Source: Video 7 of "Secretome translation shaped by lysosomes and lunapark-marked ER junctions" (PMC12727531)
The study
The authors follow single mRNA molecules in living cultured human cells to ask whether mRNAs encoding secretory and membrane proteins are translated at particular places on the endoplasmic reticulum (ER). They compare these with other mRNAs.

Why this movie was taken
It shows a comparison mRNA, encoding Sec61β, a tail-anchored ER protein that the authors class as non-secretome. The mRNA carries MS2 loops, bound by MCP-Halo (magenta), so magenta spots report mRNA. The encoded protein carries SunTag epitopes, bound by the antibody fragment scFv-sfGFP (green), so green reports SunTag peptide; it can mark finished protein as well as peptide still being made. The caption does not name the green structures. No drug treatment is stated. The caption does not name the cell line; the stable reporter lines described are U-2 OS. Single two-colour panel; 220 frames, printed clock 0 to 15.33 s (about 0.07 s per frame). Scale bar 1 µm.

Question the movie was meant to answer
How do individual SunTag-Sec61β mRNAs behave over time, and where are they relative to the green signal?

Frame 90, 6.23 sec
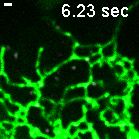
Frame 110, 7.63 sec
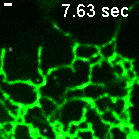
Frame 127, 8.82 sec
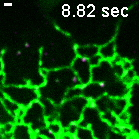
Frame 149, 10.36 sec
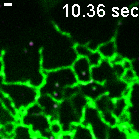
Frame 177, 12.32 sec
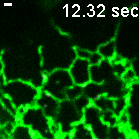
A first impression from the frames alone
A SunTag-positive particle may stay about 7.5 s at one off-ER site while the surrounding ER rearranges. Seen: a pale or SunTag-dominant particle is found again and again at nearly the same place (6.23, 6.51, 7.00, 7.84, 8.26, 8.82, 9.59, 10.36, 10.92, 11.34, 12.25, 13.09 s). Most positions lie within roughly half a micrometre, and the whole range is about 1.3 µm. It stays clear of resolved tubules while the bounding tubules bow, break and rejoin. The notes split this into short confinements of 0.6 µm or less and treated gaps near 9.87 and 11.7 s as separate particles. If it is one particle or one site, this off-ER stay nearly matches the best ER-associated stay. It does not reach the compartment walls, so an ER fence cannot explain it. Inference: a fixed non-ER anchor (cytoskeleton, mitochondrion, endolysosome) or an unresolved ER element may hold a translating mRNA.

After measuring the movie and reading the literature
A mobile mRNA lingers between ER tubules
One SunTag-positive mRNA spot stayed in an open gap between ER tubules for about 5.8 seconds, but it moved quickly inside the gap, as a freely diffusing mRNA would, and was not held at one fixed site.

What cannot be settled comes first. This movie has no label for organelles, filaments or ER lumen, and no drug, so whatever surrounds the particle, and whether it is translating, is untested. The claim concerns one particle in one gap of one cell.

The first reader saw a SunTag-positive particle return to the same ER-free patch from 6.2 to 14 s and suggested that a non-ER anchor holds a translating mRNA there. At full frame rate the story splits. From 6.2 to 7.9 s there is no single particle: two or more spots are resolved in 16 of 33 frames, then none for three frames. From 8.2 to 14.0 s there very probably is one. A spot with both mRNA and SunTag label is found in 76 of 84 frames, with two gaps after which it returns 0.5-0.65 µm away at similar brightness. It usually stays about 1 µm from ER and reaches it in frame 201.

It is not anchored. It moves 0.20 µm per frame over 1.2 x 1.5 µm, with D 0.11-0.17 µm²/s and MSD(1 s) 0.38 µm². That is about seven times the source paper's mobile cutoff, inside its SEC61B distribution, and near published cytoplasmic β-actin mRNA. The one held spot tracked as a control, SunTag(+) cytERM in Video 4, does not move a pixel.

Two measurements went against plain diffusion. MSD flattens between 1 and 3 s, and the particle comes near ER walls less than simulated particles do (median distance p 0.007-0.04). But the detector rejects spots touching ER, so the track was selected to avoid walls. When simulations face the same rule in the same moving ER mask, the real particle is unremarkable: compactness p 0.27-0.48, MSD at 2.4 s p 0.16-0.31, wall distance p 0.15-0.19. Across 15 mobile off-ER tracks, low long-lag MSD (p below 0.1) occurs in 2 of 14 testable and wall avoidance in 1 of 15, about chance. Before matching, 4 of 14 looked flattened, one of them SunTag-negative. A weak cage acting on some particles is not excluded.

Green at the vacated site shows no consistent hidden ER. The paper already calls these mRNAs mobile with little evidence of confinement; its junction-distance plot uses ER-bound mRNAs, so such a particle is not described. Corralled mRNA off the ER is also known.

Best reading: a mobile mRNA that happened to stay in one open gap and in focus. The anchor interpretation is not supported.

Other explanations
FIXED NON-ER ANCHOR (first reader): about 0.02. Against: 0.20 µm steps per frame over 1.2 x 1.5 µm; the anchored control spot in Video 4 does not move a pixel. For: MSD flattens at 1-3 s, but it has risen again by 4.2 s.

SOFT CAGE OR LONG FLEXIBLE TETHER in the gap (filaments, an unlabelled organelle, thin lamella): about 0.12. For: MSD plateau; uncorrected wall avoidance; tracks 179-220 and 183-220 still flatten after selection matching (p 0.05-0.09). Against: the focal track itself does not stand out after matching (p 0.15-0.31 at least). Not clearly tied to SunTag: a SunTag-negative mRNA (frames 55-102) flattens to a similar degree (unmatched p 0.06-0.12; matched 0.13-0.21).

HIDDEN DIM ER ELEMENT: about 0.03. With the particle absent, site green was 19.3, 20.6, 17.1 against 20.3, 19.8, 16.8 in the rest of the gap, ER above 200. Against this reading of no ER: in frames 141-142 the site was 23.1 against 19.5, possibly the fading particle. A very thin or out-of-focus element is not excluded.

SEVERAL PARTICLES TAKEN FOR ONE within 8.2-14.0 s: about 0.05 as the main explanation, through a swap in a gap. It is shown for 6.2-7.9 s.

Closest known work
NEAREST: PMC4764586 (opened, passages read), Katz et al. eLife 2016: β-actin mRNA in fibroblasts, single-component D 0.19 µm²/s in cytoplasm and 0.12 near focal adhesions, where MSD plateaus ('corralled', about 0.1 µm²); puromycin and hippuristanol raise mobility. Same: mRNA at this speed, MSD plateau. Differs: transcript, adhesion and ribosome labels, no ER map. Left as new: only one unselected-in-print example of a SunTag-SEC61B mRNA lingering between tubules, with no mechanism.

PMC12727531 (source, opened): same reporter, classed mobile; no long-lag MSD or off-ER stay for SEC61B.

PMC12262303 (opened, passages read): HOPS condensates constrained by ER tethering, GEMs not corralled; larger, slower particle, hyperosmotic stress.

PMC9217131 (abstract only): single XBP1 mRNA recruited to ER; opposite location.

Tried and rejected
- A single 7.5 s stay: 6.2-7.9 s holds two or more particles in 16 of 33 frames, then 3 frames with no spot.
- Anchoring: step size and range.
- Drift or repeated frames: drift about 1 px, no repeats.
- Red bleed-through: median red on saturated ER 7, particle red about 70-90.
- Hidden ER: no consistent excess green.
- Wall avoidance as evidence for a cage: nominal p 0.007-0.04 for median distance falls to 0.15-0.19 when simulations face the same detection rule.
- Thirds of the track: Rg p 0.28-0.83.
- Technical: a check crashed after 14 tracks and was rerun. In a check scale bars were picked up as immobile tracks (Video 4 x 6, y 78; Video 5 x 6, y 54) and ignored; the Video 4 scale reading failed, so only 'no pixel movement' is used. A request for another movie file was refused as not listed.

